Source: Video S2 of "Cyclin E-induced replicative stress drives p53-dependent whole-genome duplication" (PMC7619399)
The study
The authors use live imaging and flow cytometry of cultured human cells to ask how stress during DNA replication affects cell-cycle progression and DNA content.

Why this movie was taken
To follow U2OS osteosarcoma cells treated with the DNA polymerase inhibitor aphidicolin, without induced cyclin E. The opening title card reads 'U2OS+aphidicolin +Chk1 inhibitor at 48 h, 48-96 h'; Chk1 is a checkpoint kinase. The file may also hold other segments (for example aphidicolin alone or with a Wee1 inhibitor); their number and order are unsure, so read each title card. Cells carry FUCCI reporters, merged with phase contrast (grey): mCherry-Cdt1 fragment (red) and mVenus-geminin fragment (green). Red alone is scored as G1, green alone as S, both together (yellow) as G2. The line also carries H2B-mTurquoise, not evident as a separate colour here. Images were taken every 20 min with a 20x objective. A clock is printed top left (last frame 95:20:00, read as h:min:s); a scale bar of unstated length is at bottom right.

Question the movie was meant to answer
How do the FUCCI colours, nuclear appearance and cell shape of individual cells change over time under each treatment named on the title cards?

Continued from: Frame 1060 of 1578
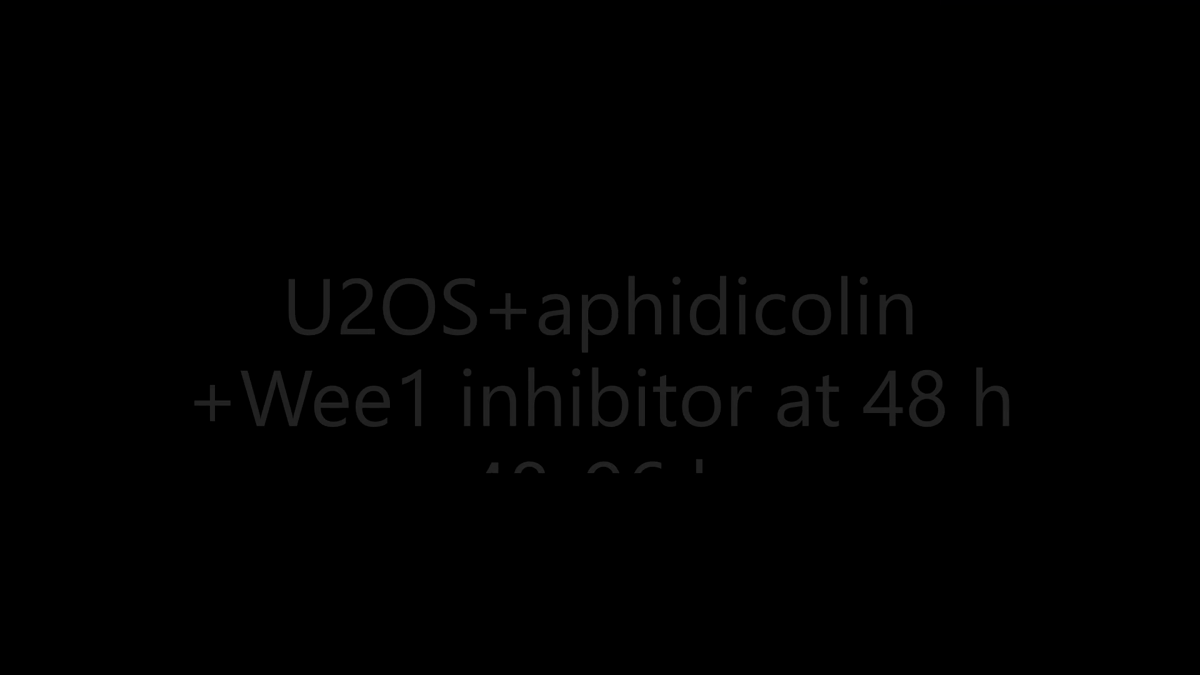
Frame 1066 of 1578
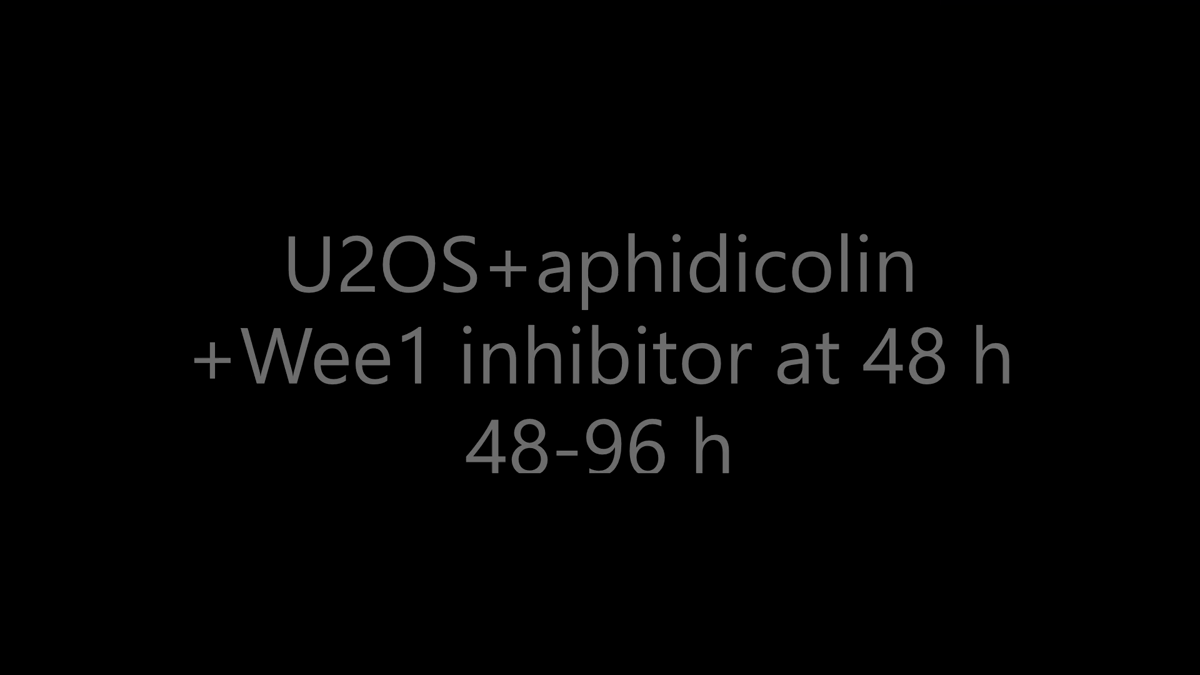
The U2OS cells in the Wee1-inhibitor condition are still out of view, so this interval says nothing about their response. The card now confirms the 48–96 h window that I had inferred from its partly legible last line.

The matching window allows this segment to be compared with the Chk1 one hour by hour. Both populations should have spent the same two days in aphidicolin with their checkpoint kinases intact, so their opening mixes of Cdt1 and geminin ought to be similar, and a large difference would weaken the comparison. Timing may then be informative. If rounding begins within the first two or three hours, as it did under the Chk1 inhibitor, the inhibitory phosphate on CDK1 was probably the shared brake. Differences later on, in S-phase re-entry or death, could instead reflect Chk1's separate roles in limiting origin firing and protecting forks.

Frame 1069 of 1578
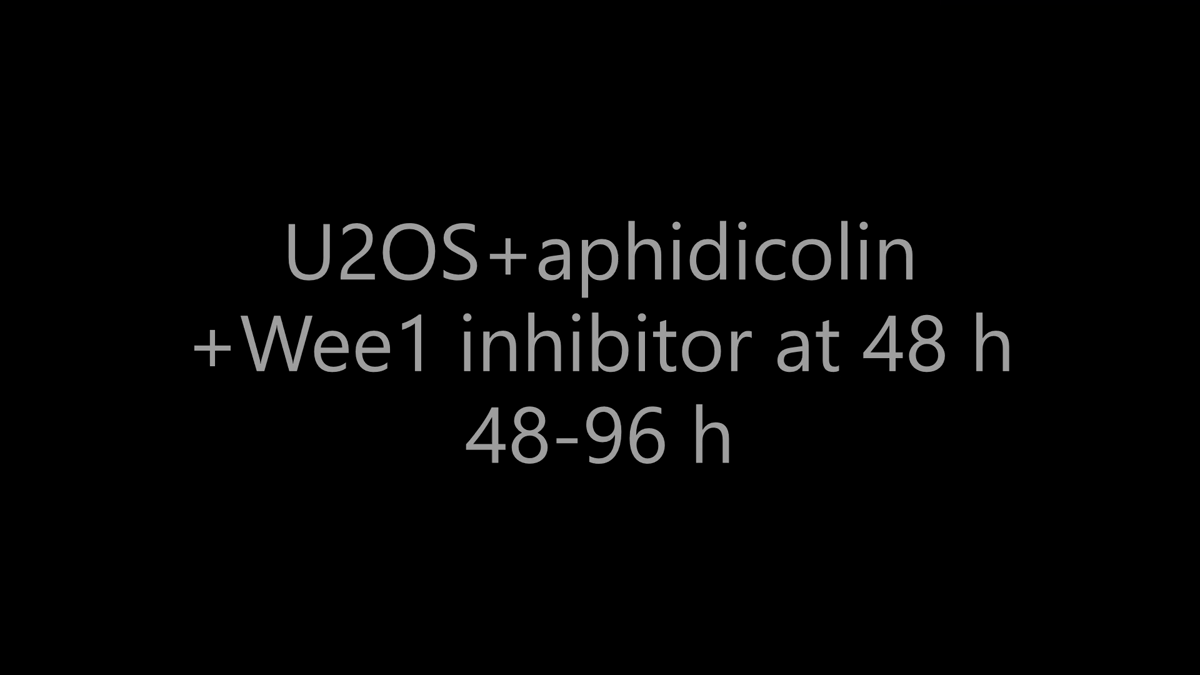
The U2OS cells given the Wee1 inhibitor are still out of view. Only the title card has become fully legible, with the same treatment and window and no clock running, so their response remains unknown.

One caution about the reporters applies especially here. In other work, CDK1 phosphorylates Cdt2 from late S phase, which keeps CRL4-Cdt2 off PCNA and lets some of its substrates build up again [PMC8871960]. If the Cdt1 fragment is the CRL4-Cdt2-sensitive type, as I suspect, Wee1 inhibition could return it to geminin-positive cells by raising CDK1 activity, even while their DNA is incompletely copied. Gain of Cdt1 just before rounding would then not show that S phase had finished. A cell that rounds with geminin alone would point more directly to mitosis forced from S phase, provided that it goes on to divide or re-spread, since a dying cell can also round.

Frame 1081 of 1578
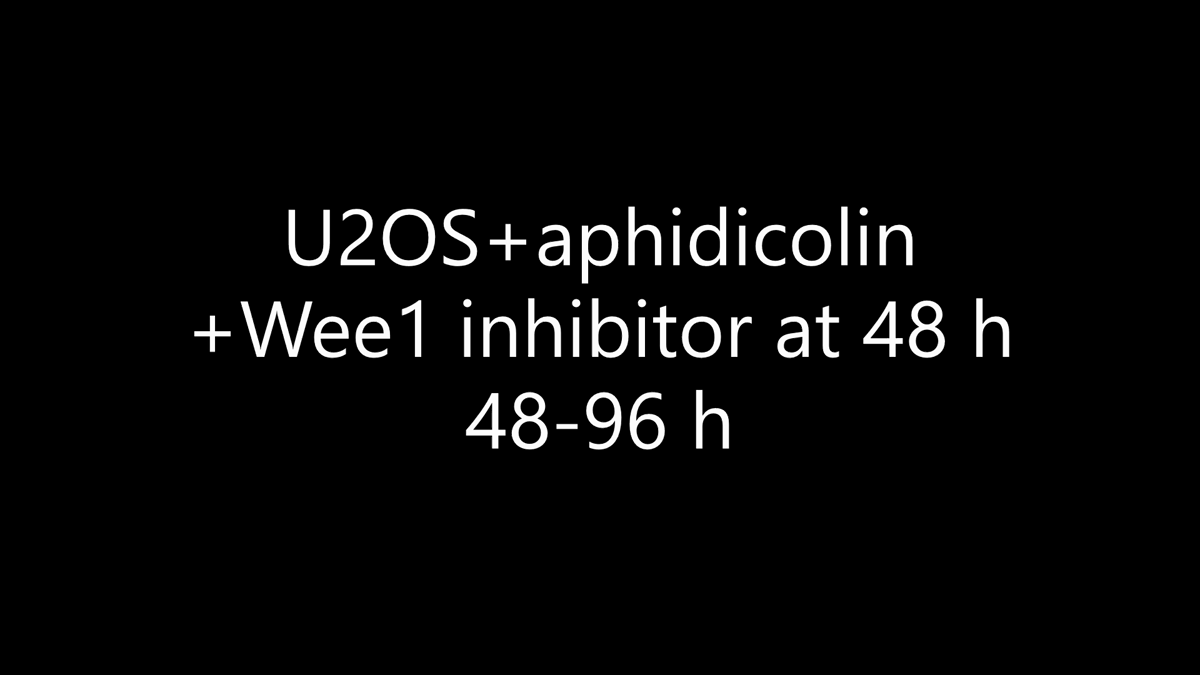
The U2OS cells given the Wee1 inhibitor are still out of view: only the title card is showing, unchanged in content and with no clock, so this interval says nothing about their response.

One further point bears on reading their first hours. Wee1 is not the only kinase that restrains CDK1; in other work, the related Myt1 also phosphorylates it, and most Wee1 inhibitors spare Myt1. A weaker or more staggered wave of rounding than under the Chk1 inhibitor would therefore not rule out inhibitory CDK1 phosphorylation as the brake, since Myt1 could be holding some cells back. Wee1 loss may also slow mitotic exit, because the kinase normally helps switch CDK1 off. If so, cells that round should keep geminin and stay rounded for longer, and long-rounded cells would need to be followed to division, slippage or death before being counted as any of these.

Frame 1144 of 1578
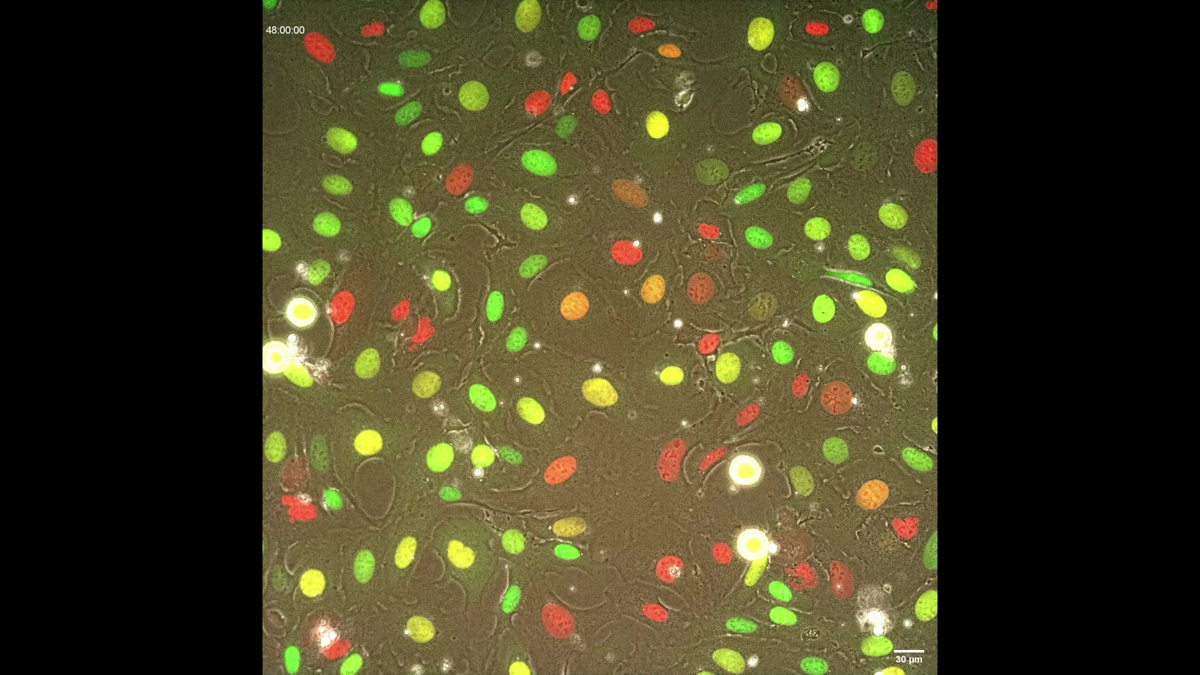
The U2OS cells about to be tested with the Wee1 inhibitor start out much like the Chk1 set, which supports comparing the two. At 48:00, most nuclei hold geminin, alone or with varying Cdt1, and many are about 25 µm long. This fits continued growth while aphidicolin delays replication and mitosis. Roughly a quarter carry Cdt1 alone.

Escape has already begun or occurred earlier: five bright, rounded cells retain both markers and are probably mitotic, though some may be dying. Several lobed or fragmented Cdt1-only nuclei suggest earlier faulty mitoses, and phase-bright remnants suggest deaths. If the inhibitor has only just been added, most of this reflects aphidicolin.

A handful of flat, sizeable nuclei carry strong Cdt1 with weaker geminin. In the aphidicolin-only segment, nuclei in this state were usually losing geminin while flat and went on to Cdt1 alone, so these are probably partway through mitotic bypass. One frame cannot show the direction, but whether they round up now will test how far a bypassing cell can still be turned back into mitosis.

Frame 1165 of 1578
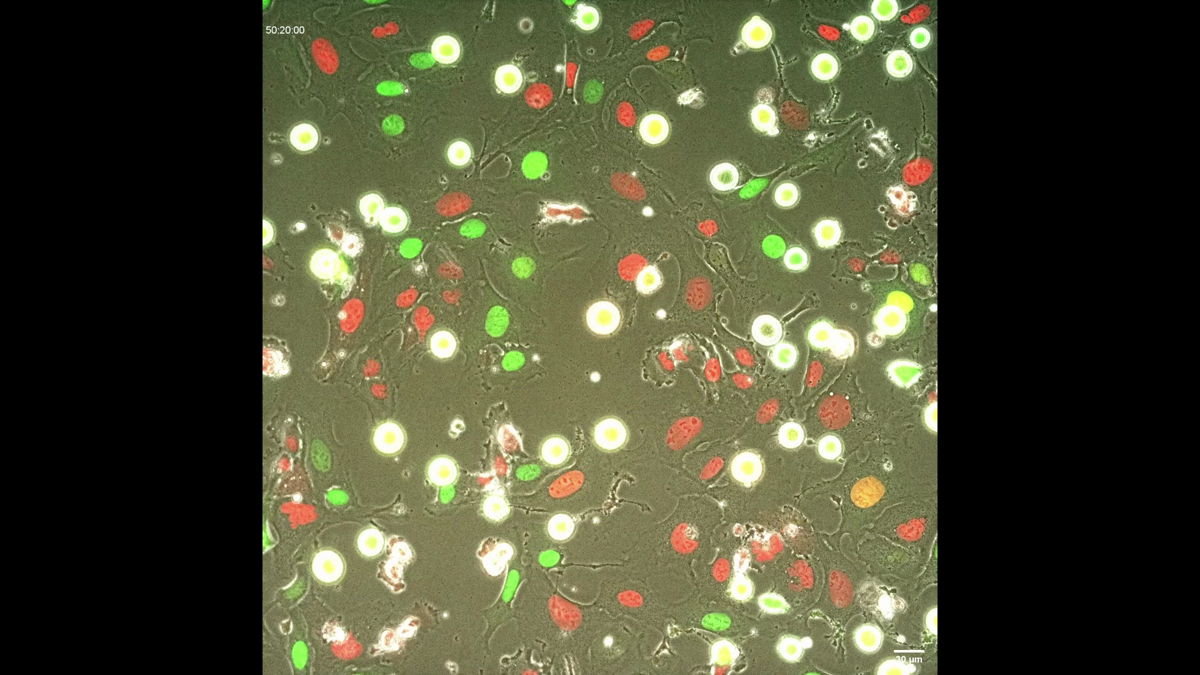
Wee1 inhibition sends most double-positive cells into mitosis within the hour, so inhibitory CDK phosphorylation was probably the brake and Myt1 alone could not hold it. By 48:40 geminin has spread through the cytoplasm of many cells, as expected at nuclear envelope breakdown, and by 49:20 dozens are round. In aphidicolin alone no more than about a dozen were round at any time.

Exit varies. One cell that rounded by 48:20 is dividing by 49:20, having lost geminin, and re-spreads with small, Cdt1-only nuclei, as expected once APC/C is active. Many others stay round past 90 minutes with both markers, perhaps held by the spindle checkpoint over under-replicated chromosomes.

Readiness follows reporter state. Double-positive cells lead; some cells with mostly geminin round later, perhaps forced from S phase, but many geminin-only nuclei stay flat, as do established Cdt1-only cells. Of the high-Cdt1, weak-geminin cells that I took to be bypassing mitosis, at least two round, while others remain flat and one drifts toward Cdt1 alone. Partial bypass can therefore still be reversed, probably until geminin and the cyclins are gone.

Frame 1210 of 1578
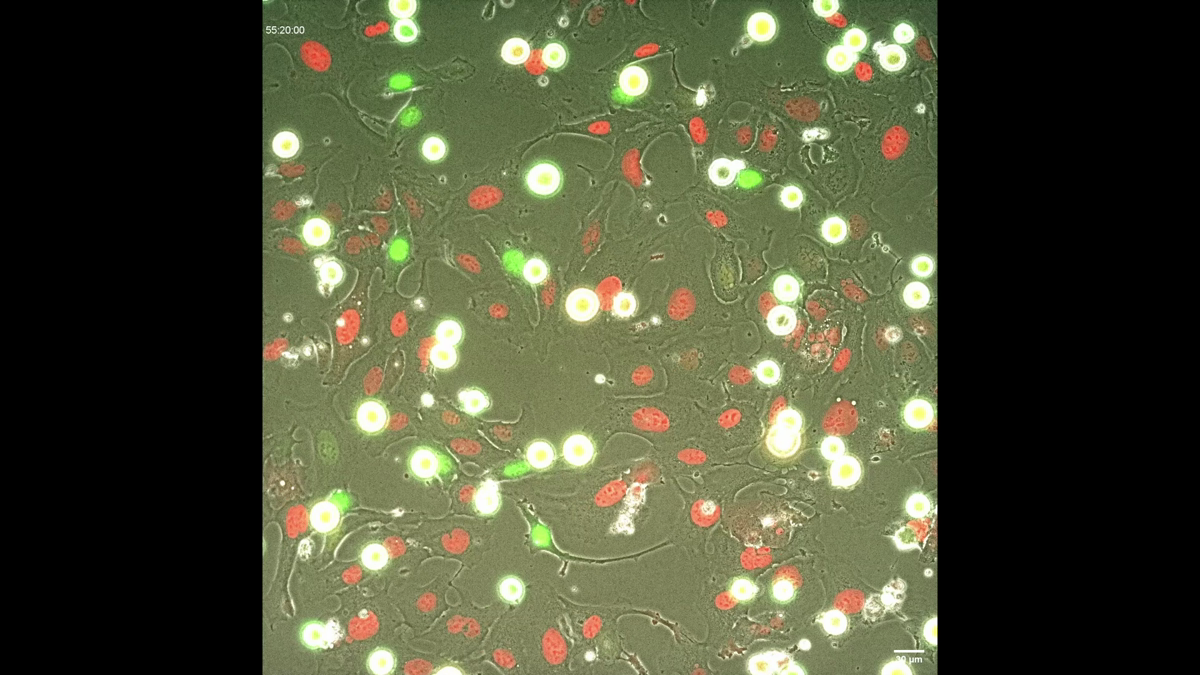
Wee1 inhibition keeps feeding cells into mitosis, and the later entrants come largely from S phase. My earlier note that many geminin-only cells stay flat captured delay more than resistance: about half of those flat nuclei are gone by 55:20. One cell spills geminin into its cytoplasm at 52:00 and is round by 52:40; a larger one does so at 53:40 and is round by 55:20. Rising CDK activity is probably overriding incomplete replication one cell at a time, although rounding alone does not prove productive mitosis. A flat cell with strong Cdt1 and weaker geminin also rounds by 52:40, another sign that a cell probably on the way to bypass can still be driven into mitosis.

Exit is slow and often faulty. Some forty cells are round with reporter both at 49:20 and at 55:20, and several of them keep both markers for at least five hours, consistent with prolonged mitotic arrest or dying cells. By 54:40 one rounded cell has apparently re-spread with a cluster of small Cdt1-only nuclei, suggesting slippage or failed division. Smaller Cdt1-only nuclei also accumulate, while large ones stay flat.

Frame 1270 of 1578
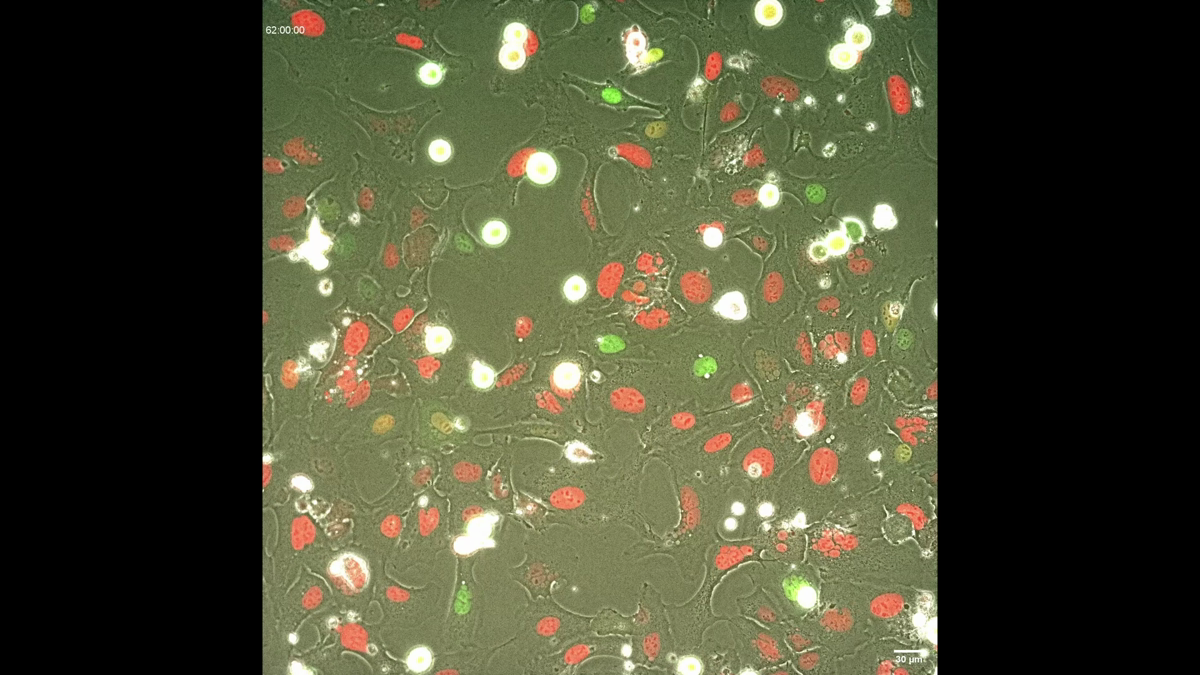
Wee1-inhibited cells are now leaving mitosis faster than they enter it, often by slippage or death. Round cells with reporter fall by about two-thirds between 55:20 and 62:00, while lobed Cdt1-only nuclei and phase-bright remains accumulate. One large rounded cell loses geminin by 56:20 yet stays round for over three hours, then spreads by 61:00 with a cluster of small Cdt1-only nuclei. APC/C has probably switched on without proper chromosome segregation, leaving micronuclei.

Entry continues: a slender geminin-only cell fills with geminin at 59:40 and appears round by 61:00.

Wee1 inhibition does not abolish mitotic bypass. One flat nucleus has geminin alone until about 58:00, becomes mixed from 58:40 and carries Cdt1 alone by about 60:20, staying flat, single and undivided in every 20-minute image. It loses geminin within about two hours, faster than most cells in aphidicolin alone.

Two flat nuclei in the centre, one of which first carried Cdt1, show faint geminin by 57:40 that then brightens, consistent with S-phase entry despite aphidicolin.

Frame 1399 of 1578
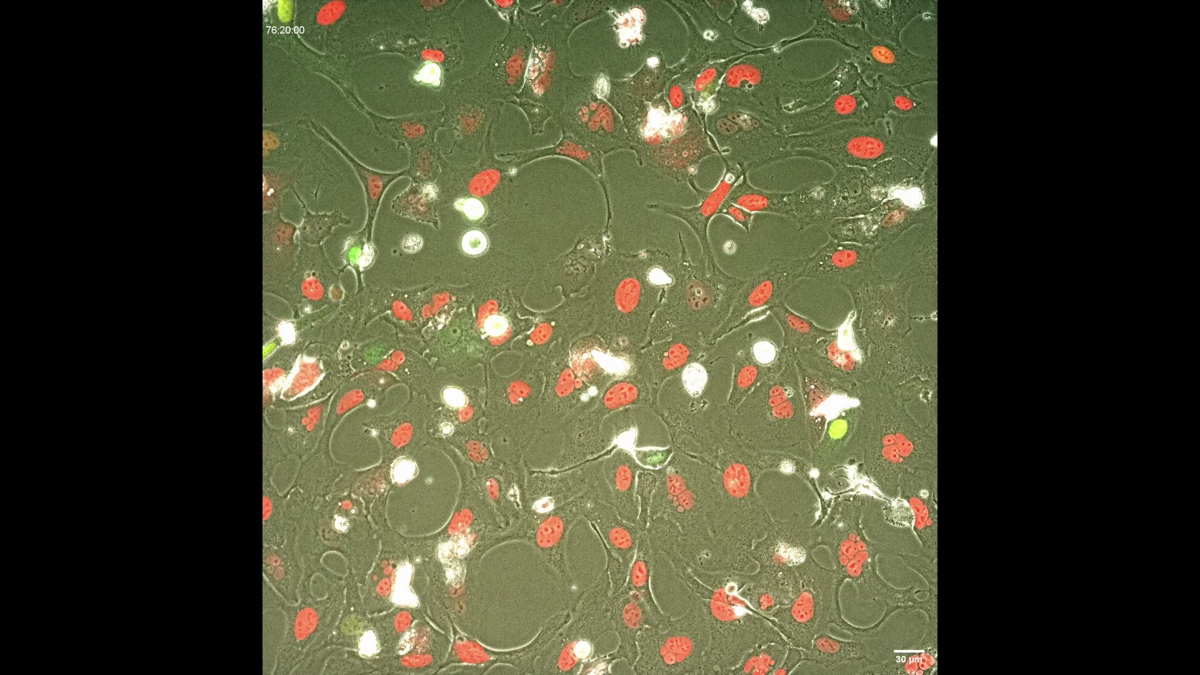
Wee1 inhibition drives even cells from G1 through S-phase entry into mitosis within about half a day. One large, flat Cdt1-only nucleus dims at 64:20, is mixed at 66:40, becomes mostly geminin-positive by 69:20, and rounds with both markers by 74:00. It then slips: by 75:00 it has lost geminin, and by 76:20 it has re-spread as one wide cell with many faint Cdt1-positive micronuclei. A second, Cdt1-rich nucleus follows the same course to rounding by 74:00. Large Cdt1-only nuclei are therefore not all durably arrested, as I had implied. Unchecked CDK probably pushes such cells toward mitosis before aphidicolin lets them finish replication; under the Chk1 inhibitor, re-entering cells showed no such rounding.

The two central geminin-positive cells spill geminin and round at about 64:40 and 66:00; the second has lost geminin and re-spread undivided by 67:20. One large rounded cell slips, losing geminin and spreading by 69:20 with clustered Cdt1-only nuclei that persist; another collapses while retaining geminin, probably dying without exiting mitosis.

Round and geminin-positive cells are now scarce, leaving mostly Cdt1-only nuclei, many lobed, plus remains.

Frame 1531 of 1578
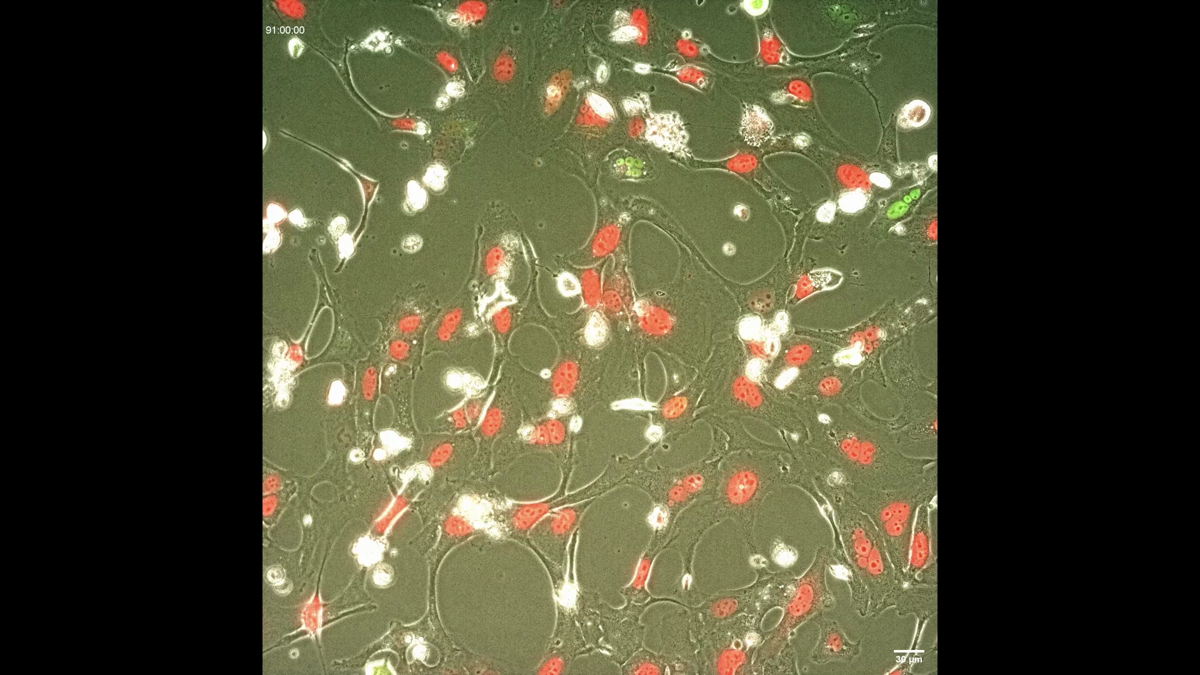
Wee1-inhibited cells left with damaged nuclei are not all finished cycling: some re-enter S phase. Near the right edge, a lobed, fragmented nucleus loses its Cdt1 between 76:20 and 78:20 as geminin appears, and holds brighter geminin alone at 91:00. Above centre, a compact, phase-bright cell that carried Cdt1 alone becomes mixed from about 81 h, re-spreads by 87:20 with a cluster of small nuclei, and carries mainly geminin by 91:00. Cdt1 giving way to geminin suggests a new S phase after an earlier faulty mitosis, which could raise DNA content even though aphidicolin slows synthesis.

Such re-entry refills the pool for mitosis. A geminin-positive cell at the right edge at 86:00 is probably the one round by 88:20, and it loses geminin while still round by 91:00, though it may be dying.

Not every cell that gains geminin goes on to lose Cdt1. Near the centre, a flat Cdt1-only nucleus gains geminin from about 83 h, is brightest near 89:00 and has lost nearly all of it by 91:00, with Cdt1 strong throughout. APC/C was probably off for some hours without a true S phase beginning.

Most survivors remain Cdt1-only, and phase-bright remains persist as the layer thins.

